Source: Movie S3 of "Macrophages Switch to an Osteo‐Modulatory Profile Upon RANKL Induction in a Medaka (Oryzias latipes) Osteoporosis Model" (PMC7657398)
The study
The authors use transgenic medaka (Oryzias latipes) in which a heat-shock makes the fish express RANKL, a signal that induces extra osteoclasts (bone-resorbing cells). They film macrophages and osteoclasts in living, anaesthetised embryos embedded in agarose.

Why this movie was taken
It follows cells along the trunk at a later stage, with filming from 30 h after heat-shock. The embryo is rankl:HSE:cfp/mpeg1:mCherry-F/ctsk:GFP. Red is membrane-targeted mCherry under the macrophage promoter mpeg1; green is GFP under the cathepsin K (ctsk) promoter, an osteoclast reporter. The grey background appears to be transmitted light. Single panel, confocal time-lapse. The printed clock (hh:mm) runs from 00:00 to 10:03 over 67 frames, so about 9 min per frame. Scale bar 50 µm. Labels: na, neural arch; AGM, aorta-gonad-mesonephros. White arrowheads and a white box mark places of interest to the authors.

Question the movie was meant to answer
How do the red and green cells behave over time after RANKL induction, in position, shape, colour and contact with each other?

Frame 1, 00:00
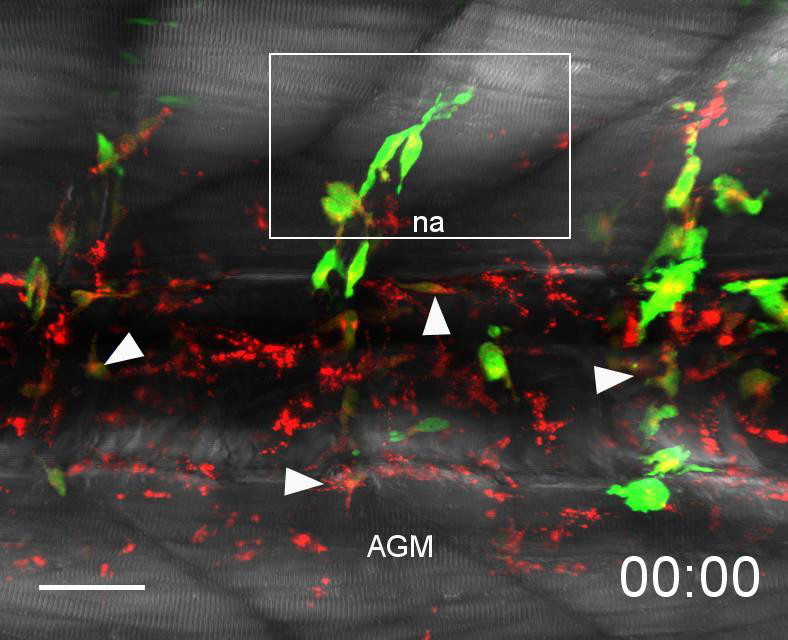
This is the trunk of a living medaka embryo, with striated body muscle flanking the axial skeleton: neural arches rising over the spinal cord, the notochord and forming vertebral bodies below them, and the AGM, a blood-forming region, underneath. Osteoclasts come from the monocyte-macrophage lineage. In other vertebrates RANKL binds RANK on such precursors and switches on a resorption program that includes cathepsin K, the protease that digests bone collagen. Here RANKL was forced on about 30 h ago, so the movie can test whether mpeg1-positive macrophages themselves become ctsk-positive, and how they reach bone and contact other cells.

Differentiation is already well under way but uneven. Strongly ctsk-positive cells lie in elongated, branching chains along the neural arches, as expected of osteoclasts attached to mineralized bone, and others sit along the vertebral column and near the AGM. Macrophages carrying only mpeg1 signal are scattered between them, many appearing as beaded, granular clusters. Several marked cells, along the vertebral column and at the AGM border, carry mCherry with weaker GFP. They are probably macrophages beginning to express ctsk, although overlap of cells in depth or engulfed GFP material could look similar. One frame cannot show where any cell came from, or whether bone is being resorbed.

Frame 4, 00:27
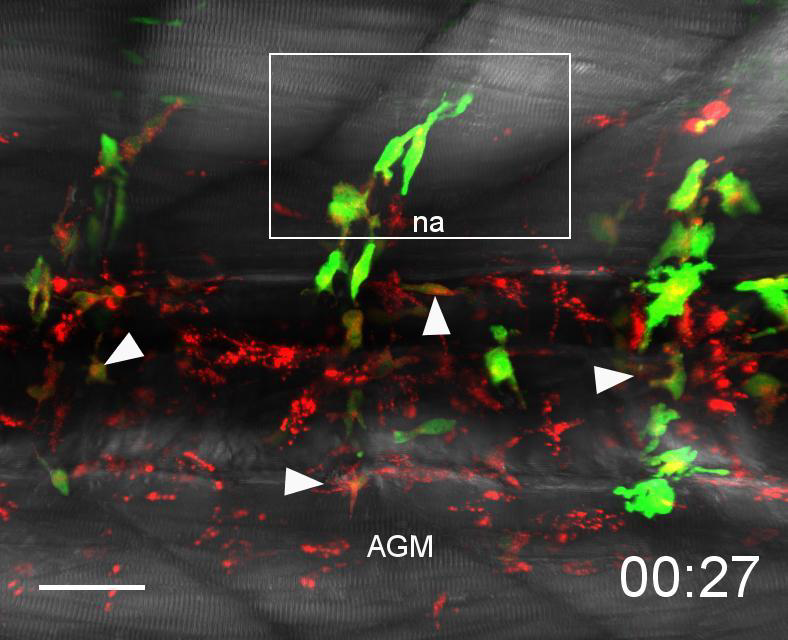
The two populations are behaving differently: macrophages with only mpeg1 signal patrol, while ctsk-positive cells hold their places and remodel their edges. Macrophages around the vertebral column and AGM change outline and position from one frame to the next, as expected of cells crawling and probing tissue. The ctsk-positive cells stay along the arches and vertebral column, probably held by adhesion to bone matrix. They are not inert, though: in the boxed arch, the elongated cells draw up a lower process from the rounded cell below, and their beaded upper ends become smoother strands.

At the tip of the neighbouring arch, macrophages are probably taking up osteoclast debris. GFP-positive beads already lie strung out beyond the uppermost osteoclast at 00:00, among mpeg1-positive cells that reach down toward it. By 00:18 the beads sit within mCherry bodies, and by 00:27 these have drawn together and away from the osteoclast, still carrying GFP spots. Overlap in depth, or macrophages beginning to express ctsk, could look similar. The marked double-positive cells show no clear GFP gain, which is unsurprising because reporter build-up usually takes hours.

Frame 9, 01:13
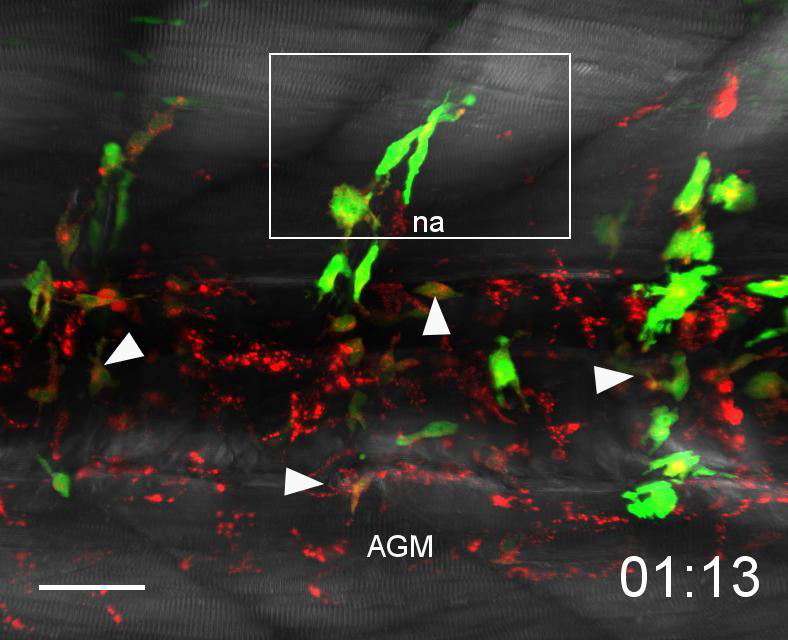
The mixed-signal cells are actively reshaping, and a shift toward the osteoclast reporter is only just detectable. On the vertebral column, the marked cell under the dorsal border shortens from a slender spindle into a broader body, while the one between the bright osteoclasts pushes a short, mCherry-rich process sideways. At the AGM border, the star-shaped cell draws in side processes and becomes narrower; its GFP has risen by about a third since 00:00, taking GFP from about 23 to 30 percent of its signal. That small change fits early ctsk induction but needs to persist. The remodelling suggests these cells still crawl and probe like macrophages. Below the boxed arch, one mixed-signal body resolves into two by 00:45, either by division or because overlapping cells moved apart.

The macrophage at the neighbouring arch tip loses its GFP-containing spots by about 00:45, then elongates. That argues against it starting ctsk expression and fits engulfed material, since acidic lysosomes dim GFP while sparing mCherry; passing overlap is less likely because the beads had moved with the cell.

The bright osteoclasts stay put but keep moving their edges: the boxed cell's lower process extends again, and the osteoclast at the AGM border becomes more compact.

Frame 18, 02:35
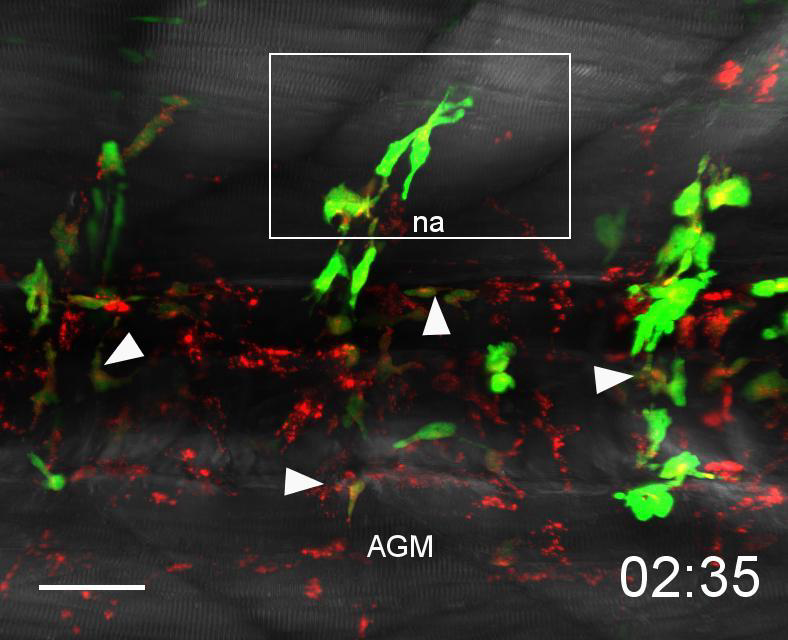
Two cells on the vertebral column now each become two bodies. The isolated osteoclast keeps its trailing processes until about 02:07, rounds up by 02:26, and becomes two touching rounded bodies by 02:35. Rounding followed by a split within one frame suggests division of a mononucleated ctsk-positive cell, but apoptotic fragmentation looks similar this early. Respreading would favour division; shrinkage or uptake by macrophages, death. The marked dorsal cell rounds up at 01:22 and shows two mCherry patches instead of one, lengthens, and by 02:07 is two separate mixed-signal cells. This too may be division, although a dim GFP-positive cell lay beside it just before and could have slipped underneath and parted again.

The attached osteoclasts reshape without leaving their sites. At the neighbouring arch the uppermost cell of the chain shortens, leaving thin strands toward the tip, and a vertebral osteoclast extends toward the AGM border. There, an mpeg1-positive macrophage arrives by 02:26 beside an osteoclast's process and stays as the process shortens; contact in depth is not proven.

The marked AGM-border cell keeps shifting: GFP creeps up as mCherry falls, and GFP is now about 40 percent of its signal. This fits early ctsk induction, though fading mCherry contributes.

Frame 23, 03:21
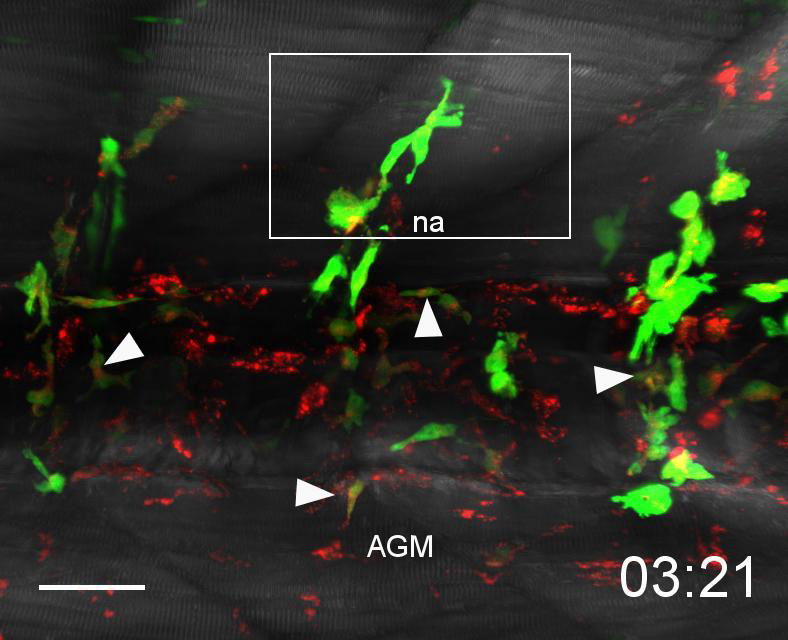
Macrophages are making mobile contacts with osteoclasts that stay on the skeleton. At the AGM border, the osteoclast beside the macrophage finishes withdrawing its process by 02:53 and rounds up. mpeg1-positive cells then press against or overlap its upper edge, and it becomes angular again by 03:21. It survives the encounter, so engulfment is unlikely; its mixed signal is probably overlap. The osteoclast above reaches toward its upper neighbour and seems to join it around 03:02–03:11, but they separate again, which argues against lasting fusion. Another macrophage crawls as a thin strand from between the arches to the dorsal vertebral border, then turns along it.

The isolated osteoclast pair stays bright and the upper body respreads, weakening the death explanation. The two remain touching, though, so division versus a constricted single cell is unresolved.

At the neighbouring arch, the top osteoclast separates from the chain and sends a process dorsally, so attachment is not fixed. The marked AGM-border cell continues its slow change: GFP edges up again and mCherry falls further, so GFP is now approaching half of its signal. A drift that continues in the same direction for hours is what gradual ctsk induction would give.

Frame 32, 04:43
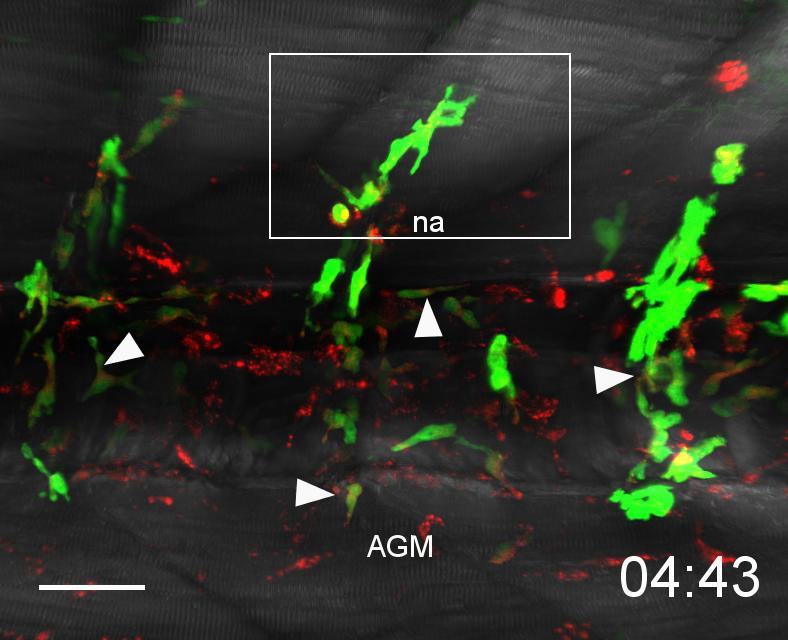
The lower osteoclast in the boxed arch now becomes the best candidate for engulfment by a macrophage. Its broad, ruffled body narrows and puts out a thin process by 04:15. A compact GFP-bright part lies at its lower end by 04:34, and at 04:43 this is a separate round body almost encircled by mCherry, while the rest of the cell remains beside it. A macrophage membrane closing around a cell fragment would look like this, as would a rounded double-positive cell. GFP fading inside the mCherry envelope would support uptake.

The isolated pair of bodies almost parts at 04:34 and is pressed together again at 04:43, with the two halves still differing in brightness. Together they cover at least as much area as the original cell, which argues against death. Two daughter cells in contact, or one cell that constricts, would both fit; in mice, RANKL-stimulated osteoclasts can also split and re-fuse [PMC7938889].

Osteoclasts on the neighbouring arch draw into a tighter column, consistent with continued attachment to bone. Below them, the marked mixed-signal cell lies against a ring-like profile, and a GFP-positive process reaches up toward it. Contact is likely, fusion unproven. At the AGM border, the marked cell's GFP has about doubled since 00:00 while its mCherry has halved, good evidence that it is switching on ctsk. The other marked vertebral cells have so far mainly lost mCherry.

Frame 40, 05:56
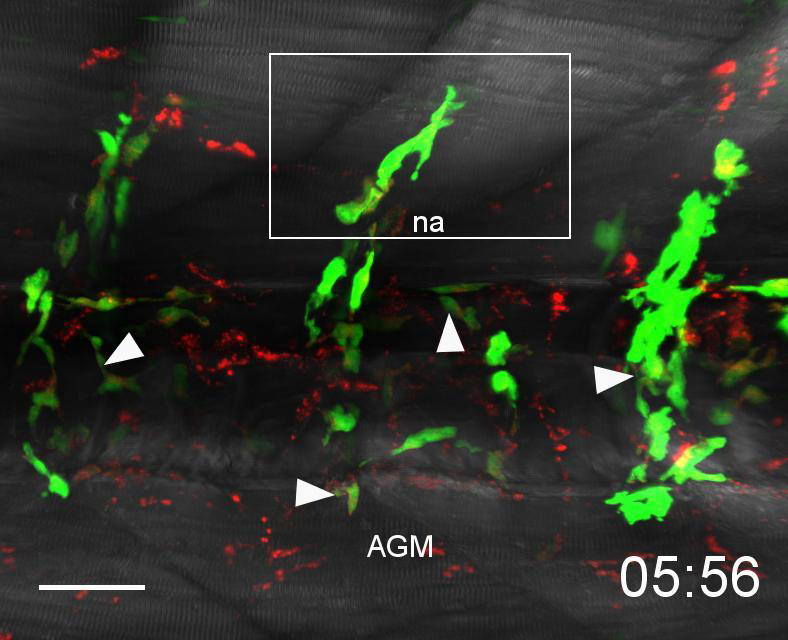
A macrophage now appears to engulf, carry off and break down part of the boxed osteoclast. The GFP-bright body inside the mCherry envelope stays bright until 04:52, loses more than half its GFP by the next frame at 05:01, and by 05:29 leaves with the mCherry cell, dorsally and along the trunk toward the far arch, at roughly 1.3 µm per minute. By 05:38 it has no visible GFP, and it then stretches out like a crawling macrophage. GFP normally lasts many hours, so loss in under an hour is too quick for the promoter switching off; acidification of the phagosome, then digestion, fits better, since mCherry keeps fluorescing in lysosomes [PMC3931630]. This supports uptake over a rounded double-positive cell. The cargo was probably a fragment, as the osteoclast remaining on the arch survives and extends its lower end; a small whole neighbour is possible.

The isolated osteoclast constricts again, and at 05:47–05:56 a gap separates two rounded bodies, so late separation after division becomes more plausible. The marked dorsal cell glides along the vertebral border, still mobile; its mCherry keeps falling without clear GFP gain.

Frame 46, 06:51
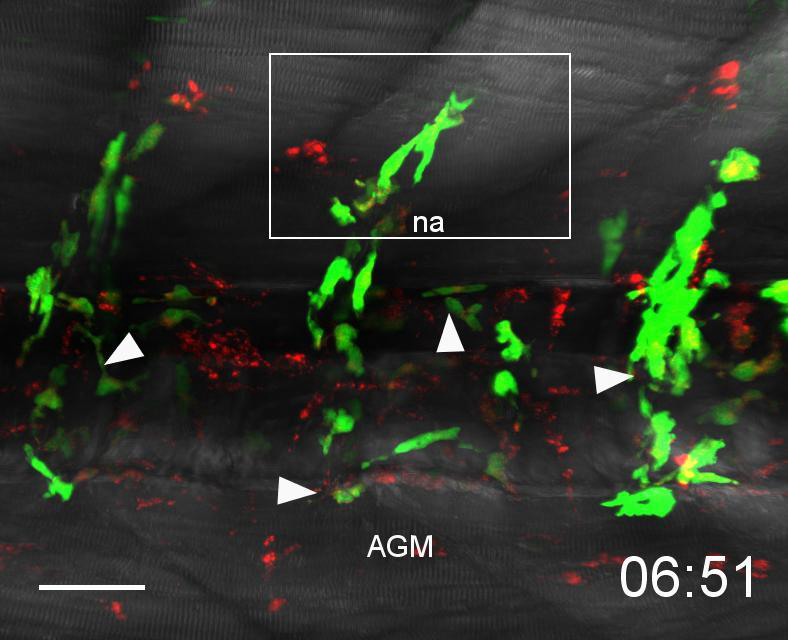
Contacts between macrophages and osteoclasts remain selective: not every touch ends in uptake. At the neighbouring arch, an mpeg1-positive macrophage crawls ventrally to the uppermost osteoclast, touches or overlaps its dorsal edge at 06:14, then withdraws by 06:42. The osteoclast stays bright, so this looks like probing. Other macrophages track along the side of the chain, whose cells hold their sites. At the AGM border, mCherry has now stayed against or over one osteoclast for more than three hours, so contacts can also be long without removing the cell.

In the boxed arch, the lower osteoclast thins around a patch of mixed signal, and by 06:51 its GFP-bright lower end is a separate body. A macrophage has moved toward it but has not visibly touched it. This may be another fragment being shed or two adjoining cells parting; uptake is not yet shown.

The isolated pair again forms one continuous profile at 06:23 before a gap reopens by 06:42, so the 05:56 gap was not a final separation. The upper body then extends lobes, which argues against death. The marked AGM-border cell withdraws its ventral process and flattens along the border while GFP rises to about two-thirds of its signal, so it is still motile as it becomes more osteoclast-like.

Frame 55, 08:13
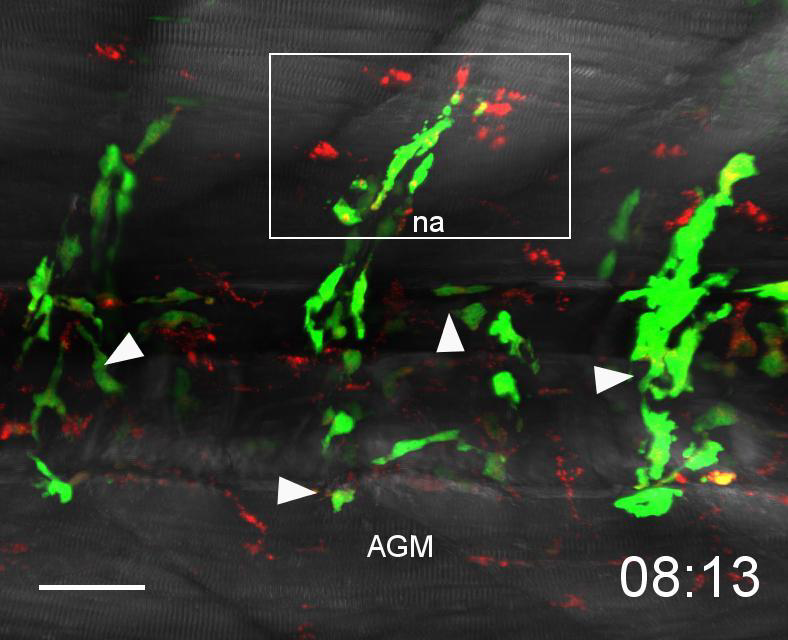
Macrophages now converge on the boxed arch as the upper osteoclasts there begin to come apart. A small GFP-positive bead lies beside the dorsal tip at 07:18, before any macrophage reaches it; by 07:37 one ventral limb has become a separate body, and by 07:55 the tip is breaking into beads. mpeg1-positive cells crawl in from above and from the neighbouring arch, and by 08:13 one touches the tip while another carries or overlaps a GFP spot. Shedding before arrival suggests that fragments attract the macrophages, perhaps through released "find-me" signals, although chance patrol is possible. The main osteoclast body survives, so this may be debris clearance or the start of death.

The lower osteoclast's detached end rejoins a thin curved profile at 07:18, but by 07:55 this has opened into a compact ventral body and a small dorsal remnant, so it may be fragmenting as well.

At the AGM border, an osteoclast's lower part separates from the upper part by 07:27, then curls and turns knobbly by 07:46 as mCherry cells at its base reach it. By 08:13 it is a compact double-positive body: probably another engulfed piece, unless GFP persists.

The uppermost neighbouring-arch osteoclast reaches ventrally and meets the chain again; contact is clear, fusion is not. The marked AGM-border cell brightens further in GFP.

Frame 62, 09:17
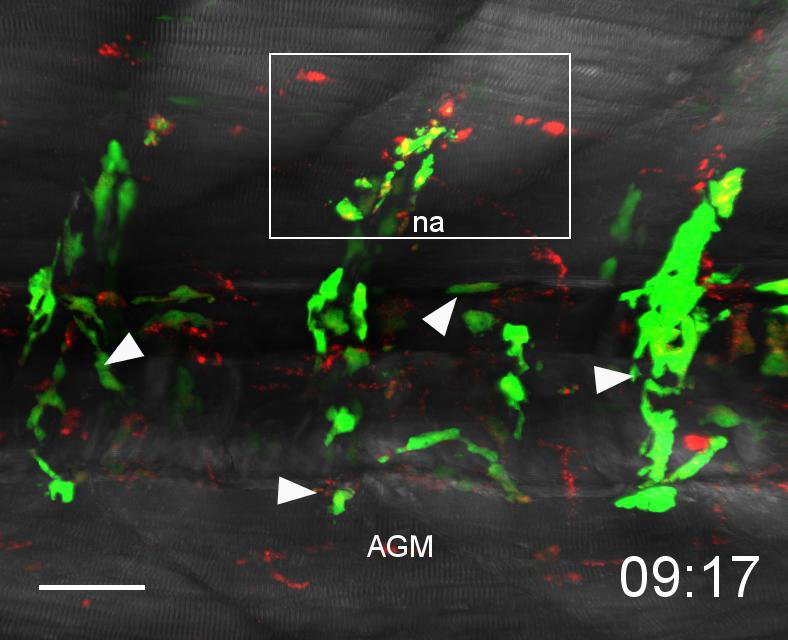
Macrophages are now dismantling osteoclasts piecemeal at several sites. At the AGM border, the double-positive body proves to be temporary: the mCherry cell moves dorsally along the osteoclast's process with a mixed core until about 08:59, is nearly GFP-free by 09:08, and has rounded up without it by 09:17. This repeats the earlier rapid loss, supporting uptake and phagosomal quenching over ctsk induction.

In the boxed arch, macrophages crowd the dorsal tip by 08:31. The upper osteoclast then shortens and breaks into clumps with mixed signal along its length, while one macrophage leaves without visible GFP. This goes beyond nibbling, so the cell may be dying, although macrophages could be causing or only clearing the damage. At the far arch the order is clearer: a dim dorsal osteoclast is a smooth spindle at 08:22 and beaded along its length at 08:31, whereas a separate mCherry cell appears beside it only at 08:50 and covers its upper beads by 09:17. Fragmentation before visible contact fits death followed by clearance.

Most osteoclasts persist. The uppermost neighbouring-arch cell parts from its chain by 08:41 and presses against it again by 08:50, with a boundary still visible at 09:17, so fusion is not supported. Its mixed core has been present since early in the movie, so it is probably the cell's own remaining mCherry, not uptake.

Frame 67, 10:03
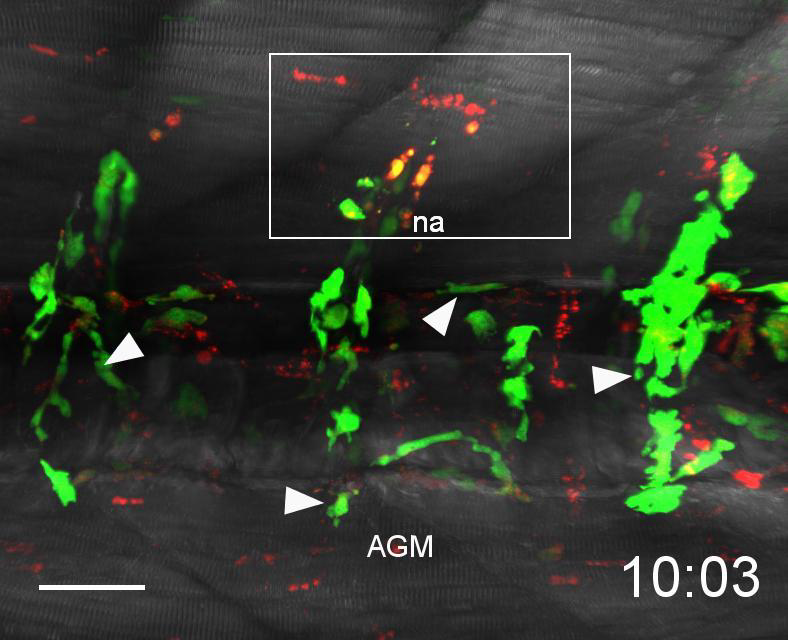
Macrophages finish taking apart the upper osteoclast in the boxed arch. Its clumps break into beads by 09:26, mCherry cells close around rounded GFP pieces by 09:35, and by 09:44 only compact bodies remain, most double-positive and one still mainly GFP with mCherry closing around it. By 10:03 that one is mixed too, and the bodies on the arch shift toward mCherry as GFP weakens, while a dorsal macrophage holds another mixed body, fitting phagosomal acidification and digestion. Losing the whole upper cell favours clearance of a dying osteoclast, although macrophages may have helped kill it. The lower osteoclast's compact remnant stays bright.

At the far arch, the mixed cluster becomes rounded, mostly mCherry bodies, supporting uptake of the beads.

Uptake is still selective: the uppermost neighbouring-arch osteoclast keeps its shape, its bright GFP and its faint mixed core while macrophages lie beside it. Nearby, a macrophage extends ventrally across the vertebral column as a thin beaded strand, still patrolling.

The isolated pair stays apart, two well-spread bodies with a gap between them and only dim processes bridging it, so separation after division is now the better reading. The marked AGM-border cell ends with about three times its starting GFP and a fifth of its mCherry, and the far-side vertebral cell has changed the same way. Double-positive cells are therefore moving toward the osteoclast state, while their origin from purely mpeg1-positive macrophages remains unproven here.

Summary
RANKL drives cells of the macrophage lineage toward ctsk-expressing osteoclasts, while mobile macrophages remove some of those osteoclasts. At 00:00 bright osteoclasts already occupied the neural arches and vertebral column, with mpeg1-positive macrophages crawling between them. Most osteoclasts stayed near the skeleton and reshaped their edges.

The marked mixed cells became steadily more osteoclast-like. At the AGM border GFP rose about threefold while mCherry fell to a fifth, taking GFP from roughly a quarter to four-fifths of the cell's signal. GFP also strengthened in other vertebral cells and on the far arch, and the mCherry-only signal along the vertebral column shrank more than sixfold. Differentiation, departure and bleaching may all contribute to that loss; macrophages seen in the dorsal muscle stayed bright.

Meanwhile, macrophages probably took up osteoclast beads at the neighbouring arch tip (00:00–00:45), a fragment in the boxed arch (04:43–05:38), a detached part at the AGM border (07:27–09:08), a beaded cell at the far arch (08:31–09:44) and most of the boxed upper osteoclast (07:18–10:03). Other contacts, some lasting hours, left osteoclasts intact.

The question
The movie answers this partly. Position, shape and contact are clear: macrophages patrol, osteoclasts remain near bone and remodel, and some contacts end in probable uptake. The colour change is good evidence that double-positive cells progress toward a ctsk-expressing state, strongest in the AGM-border cell (00:00, 04:43, 10:03) and the far-side vertebral cell. In the dorsal cell mCherry fell steeply but GFP rose only about a third. Bleaching could lower mCherry but would not raise GFP; focus changes might contribute. These cells had some GFP at the start, so their origin from purely mpeg1-positive macrophages is not shown. Double-positive therefore has two meanings: gradual GFP gain suggests differentiation, rapid GFP loss suggests engulfment. The dorsal far-arch cell probably shows both in turn, gaining GFP for eight hours, then fragmenting and being cleared. Fusion and bone resorption remain unproven.

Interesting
1. Osteoclasts break into beads before macrophages visibly arrive, in the boxed arch (07:18–08:13) and more clearly at the far arch (beads at 08:31, macrophage at 08:50). They may be dying and releasing attractants. The order is fairly clear, the cause uncertain, and phototoxicity is possible. A companion movie at 54 h shows a similar break-up and clearance that the authors label apoptosis. A live apoptosis reporter, caspase inhibition and lower light exposure would test this.

2. GFP disappears from probable cargo in under an hour while mCherry remains; the boxed cargo lost more than half within one frame (04:52–05:01). Phagosomal acidification is likely, since GFP is acid-sensitive and mCherry keeps fluorescing in lysosomes [PMC3931630]; I am moderately confident. A pH-insensitive osteoclast label, a lysosomal dye and V-ATPase inhibition could separate quenching from digestion or loss of the cargo.

3. Osteoclasts may be both merging and splitting. Those on the neighbouring arch and the column below it change from separable cells to a nearly continuous mass, but GFP is increasingly saturated there and could hide boundaries, so confidence in fusion is low. The isolated osteoclast became two bodies at 02:35 that stayed apart from 06:42, and the marked dorsal cell became two by 02:07. Division is likely for the first and possible for the second; mouse osteoclasts also undergo RANKL-stimulated fission [PMC7938889]. Nuclear and membrane markers, or photoconverting one cell and watching for cytoplasmic mixing, would decide.

